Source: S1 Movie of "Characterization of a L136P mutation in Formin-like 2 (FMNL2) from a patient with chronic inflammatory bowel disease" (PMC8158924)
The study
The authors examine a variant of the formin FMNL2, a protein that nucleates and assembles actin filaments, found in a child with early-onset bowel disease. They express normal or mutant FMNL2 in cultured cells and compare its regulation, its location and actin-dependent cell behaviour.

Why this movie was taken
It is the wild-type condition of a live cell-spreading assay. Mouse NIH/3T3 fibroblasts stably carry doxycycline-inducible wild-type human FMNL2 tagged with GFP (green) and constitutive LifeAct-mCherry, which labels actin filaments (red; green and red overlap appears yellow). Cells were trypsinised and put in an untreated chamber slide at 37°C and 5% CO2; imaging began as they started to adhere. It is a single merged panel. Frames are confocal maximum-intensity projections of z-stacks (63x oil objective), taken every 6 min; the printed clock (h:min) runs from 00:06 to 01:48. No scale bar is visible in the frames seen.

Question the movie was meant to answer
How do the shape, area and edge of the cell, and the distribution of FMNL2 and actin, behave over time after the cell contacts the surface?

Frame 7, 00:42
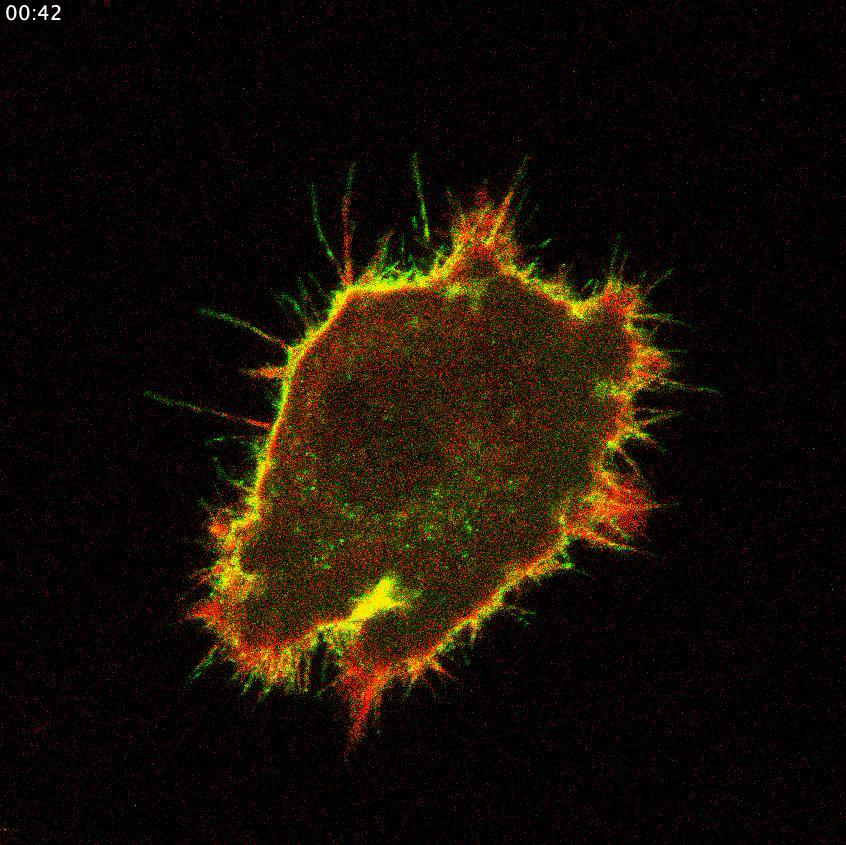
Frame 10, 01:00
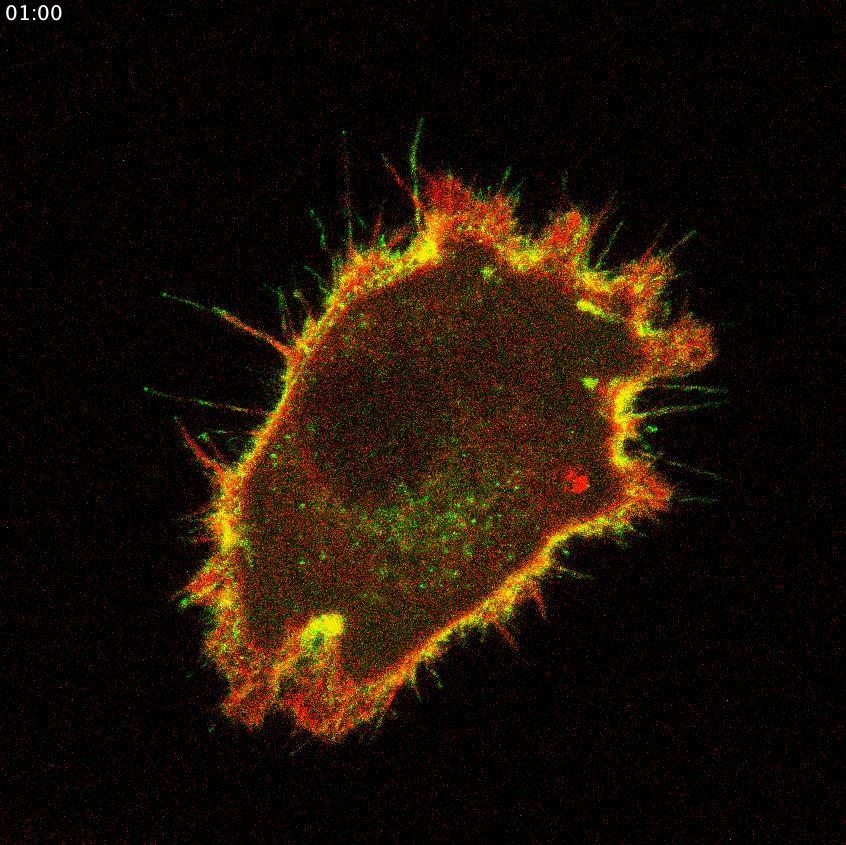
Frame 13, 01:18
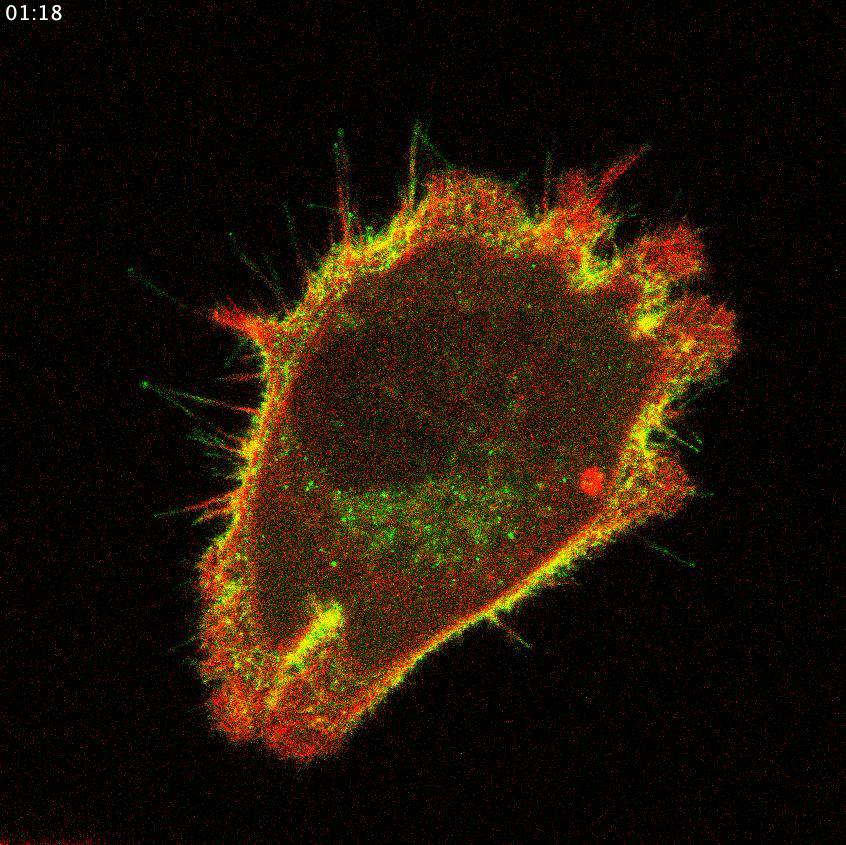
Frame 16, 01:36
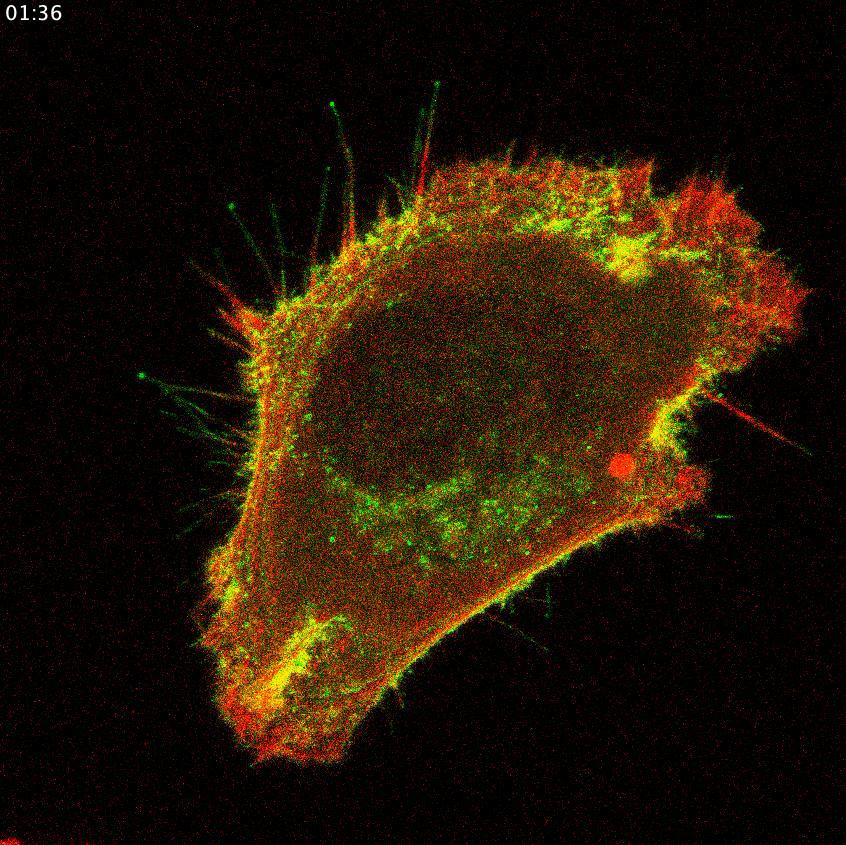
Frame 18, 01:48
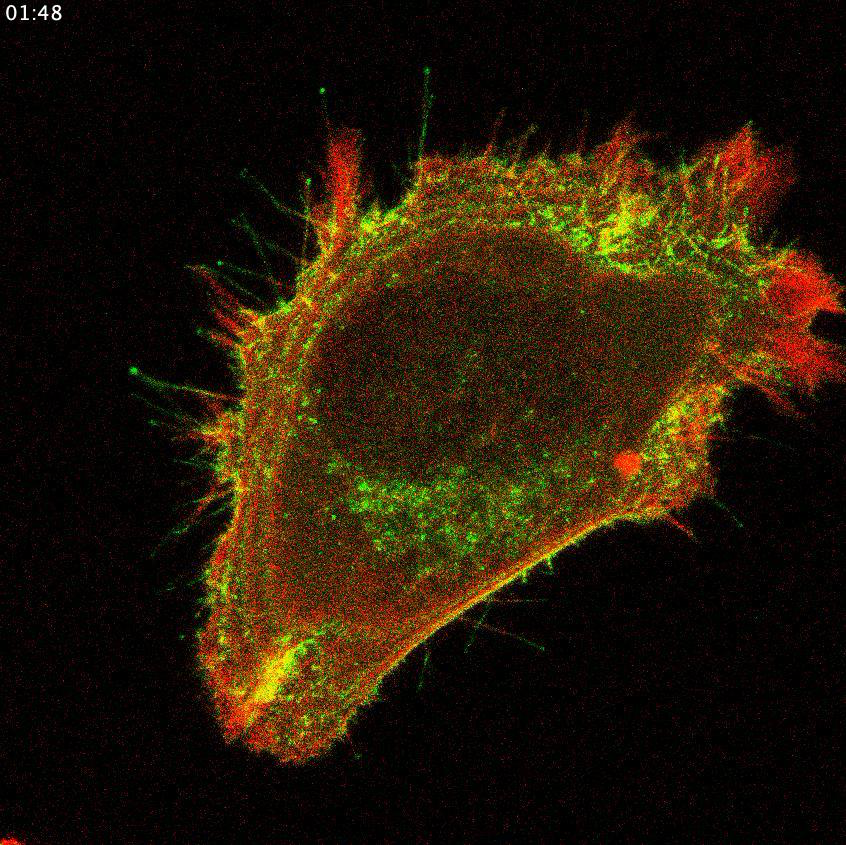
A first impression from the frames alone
Smooth cortical band gives way to several concentric FMNL2 lines. Seen: this flank is one smooth band carrying both markers at 00:36-00:54. It widens after about 01:12, and by 01:42-01:48 it holds several roughly parallel lines that follow the dark central domain. The lines are sharper in FMNL2 than in LifeAct. Known: transverse actin arcs form parallel to spreading edges, and FMNL2 binds membrane through myristoylation. Inference: either FMNL2 decorates arcs, which would be unexpected for a mainly membrane-linked formin, or contracting arcs corrugate the dorsal membrane and FMNL2 reports the ridges. The smooth band may be the precursor that splits into lines.

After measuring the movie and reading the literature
Contour-like FMNL2 lines on a flattening cell flank
In the one cell filmed, a bright FMNL2 edge band widens into several lines as the cell spreads; the fainter actin lines lie slightly inside them, and the lines may be only the way a coarse image stack draws a sloping cell surface, which the movie alone cannot settle.

What cannot be settled comes first: the cause of these lines needs the unprojected z-planes, and only projections are published. There is one wild-type cell, and no second movie can test repetition, because the mutant protein is cytoplasmic.

The observation itself is real in that cell. The filopodia-bearing flank is one smooth band until about 00:54, widens, and from about 01:06-01:18 resolves into several roughly parallel, partly braided FMNL2 lines. They exceed noise measured in the nucleus, and saturation or bleaching does not explain them. LifeAct looks smoother, but background and red-channel encoding contribute, and individual LifeAct lines are not above noise by peak-picking.

The first reader offered two readings: FMNL2 on actin arcs, or FMNL2 on membrane ridges above them. Averaged across the band, LifeAct maxima lie 1-4 px inside FMNL2 maxima in 9 of 9 windows, without lateral channel shift. In filopodia the same method finds true overlap, lag 0 and r about 0.8, in 4 of 4 frames. As imaged, FMNL2 lines do not sit on actin lines, which makes arc decoration unlikely but not excluded, since an axial channel offset could hide overlap.

A plainer route is suggested by the Methods: ten planes 0.5 um apart, two below the dish, maximum projection. A steep wall would give one band; a slope would give one line per plane. A model reproduces the contrast, and the offset if a 0.15 um axial channel difference of the right sign is assumed.

Several measurements speak against this. The model predicts seven evenly spaced lines; I count about two or three per sector, irregularly spaced. Line number grows with band width (rho 0.61) when it should stay fixed. Lines braid. A smaller inward lag also exists at the cell edge, and actin simply lying under membrane overpredicts the offset. I therefore put z-sampling of a sloping membrane at about 50%, real folds at 30%, and arc decoration at 10%.

The source paper shows the lines in Fig 3C for this same cell, without comment in the passages read. Published work places FMNL2 at protrusion tips and cortex; the nearest opened paper on mechanism is a general account of projection artefacts. What remains new is only this instance. Original planes decide it: contour lines would each occupy one plane, whereas folds or arcs would persist across neighbouring planes.

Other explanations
1. Real dorsal membrane folds over cortex or contracting arcs, FMNL2 reporting membrane: about 0.3. For: braiding, breaks, count that grows with width. Against: crests over arcs should put both markers on one line on average, but LifeAct is inward in 9 of 9 windows. Needs a membrane dye and single planes; neither exists here.
2. FMNL2 directly on transverse arcs: about 0.1. For: concentric geometry. Against: zero-lag correlation bounds -0.03 to 0.40 versus 0.76-0.85 in filopodia. An axial channel offset could hide overlap, so not excluded.
3. Old edge positions left as rings: about 0.04. The band's inner limit also moves inward, and no line holds place for many frames.
4. Noise, saturation, bleaching or codec: about 0.03 for the existence of the FMNL2 lines; they do limit the sharpness comparison.
Remaining about 0.03: other. Inward flow is untestable at 6 min per frame.

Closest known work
Nearest opened: PMC5499208 (in part): maximum projection yields a discontinuous depth map and can mislead, including false colour co-localisation. Same: the class of mechanism. Differs: not contour lines on a spreading cell, not FMNL2. What is left as new is only the instance.
PMC13632457 (in part): active and endogenous FMNL2 at lamellipodia and rear cortex in B16-F1 cells, as brightest-point projections. Same: FMNL2 on cortex away from the front. Differs: no concentric lines in passages read.
PMC5364437 (in part): FMNL2/3 at lamellipodium tips, NIH 3T3 included; no arc decoration in passages read.
PMC10046779 (in part; abstract): myristoylation-dependent FMNL2 at filopodia tips; word search found nothing on arcs or dorsal lines.
PMC3718327 (not opened, abstract only): stress-fibre subtypes. Transverse arcs are established knowledge.

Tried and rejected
Peak-picked spacing: dropped, noise gives the same. Fixed-transect kymograph for inward flow: 6 min steps too coarse. Line count versus width: came out against fixed-number contours, though narrow sectors may merge lines and segmentation is confounded by filopodia. Lateral channel shift: tested, absent. Mutant movie as control: uninformative, protein not on membrane. Edge lag as a control for slope: only weakly different from the band, does not separate the readings cleanly. Literature on terracing of projected cell surfaces: one general paper.

